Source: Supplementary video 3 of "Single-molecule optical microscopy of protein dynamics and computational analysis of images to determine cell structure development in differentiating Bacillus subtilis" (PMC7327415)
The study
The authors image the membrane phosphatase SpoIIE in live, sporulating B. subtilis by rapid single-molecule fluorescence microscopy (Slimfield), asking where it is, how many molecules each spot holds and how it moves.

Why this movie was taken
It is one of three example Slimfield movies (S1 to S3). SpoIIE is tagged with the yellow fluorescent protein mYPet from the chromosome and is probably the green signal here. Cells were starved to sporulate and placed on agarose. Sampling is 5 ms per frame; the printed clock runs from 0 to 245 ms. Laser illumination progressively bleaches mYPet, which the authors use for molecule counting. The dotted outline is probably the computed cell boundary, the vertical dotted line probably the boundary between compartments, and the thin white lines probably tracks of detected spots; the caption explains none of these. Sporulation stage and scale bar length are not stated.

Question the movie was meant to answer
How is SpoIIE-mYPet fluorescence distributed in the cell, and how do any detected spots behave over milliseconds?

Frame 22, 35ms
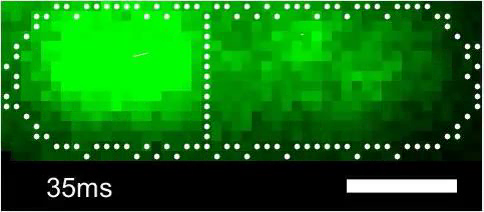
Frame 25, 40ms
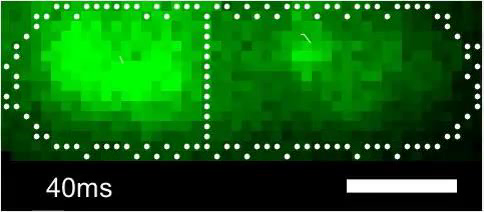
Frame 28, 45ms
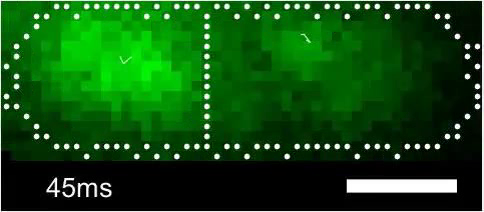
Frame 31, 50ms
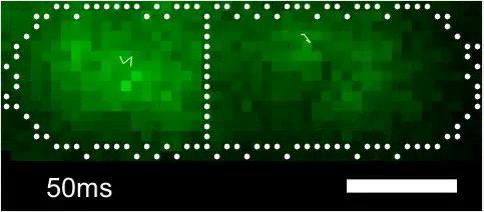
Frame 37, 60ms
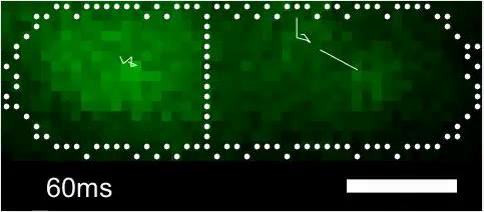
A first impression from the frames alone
The focus lost at 95 ms seems to emit again at nearly the same place at 220 to 225 ms. In the frames, a compact SpoIIE-mYPet focus sits here from 30 to 90 ms and is gone at 95 ms. At 220 ms a faint patch with a short track appears within about one or two camera pixels of the old place, and that track stays there until 235 ms. A brief track at 165 ms and one end of the 180 to 185 ms track also lie close by, with little visible signal beneath them. Established knowledge: yellow fluorescent proteins can enter dark states and recover. Inference: the 95 ms step may have been entry into a dark state, not final bleaching, and a slow or anchored SpoIIE assembly may have stayed there unseen for more than 100 ms. That would make the assembly longer-lived than its track and would affect molecule counts based on last steps. A different molecule arriving by chance is the main alternative.

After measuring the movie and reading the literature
A faded SpoIIE spot lights up again nearby
In one sporulating bacterium, a spot of the protein SpoIIE that had faded by 95 ms was followed at 215-230 ms by a fainter, almost motionless spot about 70 nm away, but nothing in these three movies can tell whether the same molecules came back or others stopped there.

Most SpoIIE in the mother cell is described as small, freely moving assemblies with D near 1 um2/s. A particle that stays put would be an exception. The first reader saw a focus vanish at 95 ms and something return to its place at 220 ms.

First, what cannot be tested here: how long mYPet stays dark under this laser, what the raw camera data show, and whether many cells do the same. The cause therefore stays open.

What is seen is one event at one focus in one mother cell. A compact spot of diffraction-limited width is fitted at 215-230 ms, amplitude up to 22.8±1.9, several times the contrast of far sites at 220-230 ms. It lies 72 nm from the mean early position. That is under twice the per-frame precision, but the y offset is about four standard errors, which counts against exact identity.

Two details change. The early focus was not steady: it fits well at 35-50 and 75 ms, and at 80 ms the peak is two pixels away. The site was not silent between: weak detections recur nearby from 110 to 195 ms, partly from a mobile spot.

For a dark state: the late spot barely moves (P 0.005 at D = 1, though 0.10 at D = 0.3), and mother-cell signal rises from 510 to 1378 between 205 and 220 ms without the forespore. Against: the signal rose away from the site too, there is no square step, and chance alone gives one late slow episode within 0.9 px with P 0.12, or 0.30 within 1.5 px.

I then ran the test the first reader proposed, as far as three movies allow. In this mother cell 3 of 16 late episodes fall at the early focus (null 0.86, P 0.048), or 2 of 12 after a further 60 ms gap, when 14% of matched sites do as well. The video 1 cell and video 2 mother cell give 6 of 51 against 3.10 (P 0.077), or 4 of 38 (P 0.17) after the gap. The pool of four compartments is above null (13 of 74 against 3.98), but leans on the video 2 forespore pole (4 of 7), which never clearly goes dark, and on the discovery event. Recurrence at a place is not re-emission by the same molecules.

The paper does not report this in the passages searched, Figs 1-6 or the graphical abstract. The nearest paper opened, on single eYFP blinking at a fixed place (PMC4571581), makes blinking ordinary. Left as new is one example: reappearance confirmed, identity undetermined.

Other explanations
1. A different molecule stopping there by chance (about 0.30). For: P 0.12-0.30 allowing for several foci and episodes. Against: small offset, slow motion in both episodes.

2. A favoured place visited by different molecules, or a bright mid-axis zone from cell geometry or focus (about 0.30). For: gap detections at 110-195 ms, early and late contrast maps correlate at 0.77-0.81, site lies near the fluorescent midline, pooled recurrence above null. Against: late spot is compact, not a hump; brightness-matched sites rarely do as well here (2% of 61, or 14% of 35 after the gap).

3. Same anchored assembly re-emitting from a dark state (about 0.30). For: position, slow motion, return of total signal, known YFP blinking. Against: see best_explanation; mYPet dark time unmeasured.

4. Return from out of focus or from a fast pool: part of 1 and 2. At 215 ms the signal is elongated toward the boundary, close to noise.

5. Compression, clipping, autofluorescence or over-tracking (about 0.10). For: lossy movie, 30-46% of mother-cell pixels near zero at 205-230 ms, tracks over weak signal at 165 and 180-185 ms. Against: fitted amplitude above 10 times its error at 220-225 ms.

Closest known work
Nearest opened: PMC4571581 (passages). Single eYFP on DNA origami blinks repeatedly at a fixed place, on-time about 30 ms, with dark states. Same: a YFP re-emitting in place. Differs: eYFP, in vitro, other laser power.

PMC3144238 (passages): mEos2 re-emits in the same spot, off-times about 0.1-0.36 s, causing overcounting. Same timescale. Differs: other protein, PALM.

PMC7327415 (source; passages and figures): mobile mother-cell SpoIIE, mostly tetramers; no re-emission found.

PMC12402101 (passage): related Slimfield method, long sequences to capture photoblinking; no SpoIIE.

PMC4284645 (passages): YPet counting in E. coli; no return of a lost focus found in the passages.

PMC11154705, PMC11270862 (search listing only): SpoIIE and the septum; not opened.

Left as new: only one example of a late SpoIIE-mYPet spot near an earlier focus, cause unknown.

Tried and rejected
Broad diffuse hump taken for a focus: rejected for 215-230 ms by width and far-spot comparison, not for the weaker gap detections. Global laser flicker: not supported (correlation 0.05). Pairing of slow tracks gave 0 of 2 in this mother cell, 1 of 13 in video 1 and 0 of 10 in video 2 mother cell; in the main movie it is uninformative because it found no early track of 3 or more frames. Replaced by late episodes at early foci, with intensity null and brightness-matched sites, two thresholds and a gap. The main-movie forespore could not be tested: no early focus found. Stoichiometry from the amplitude ratio was not pursued because display scaling is unknown.

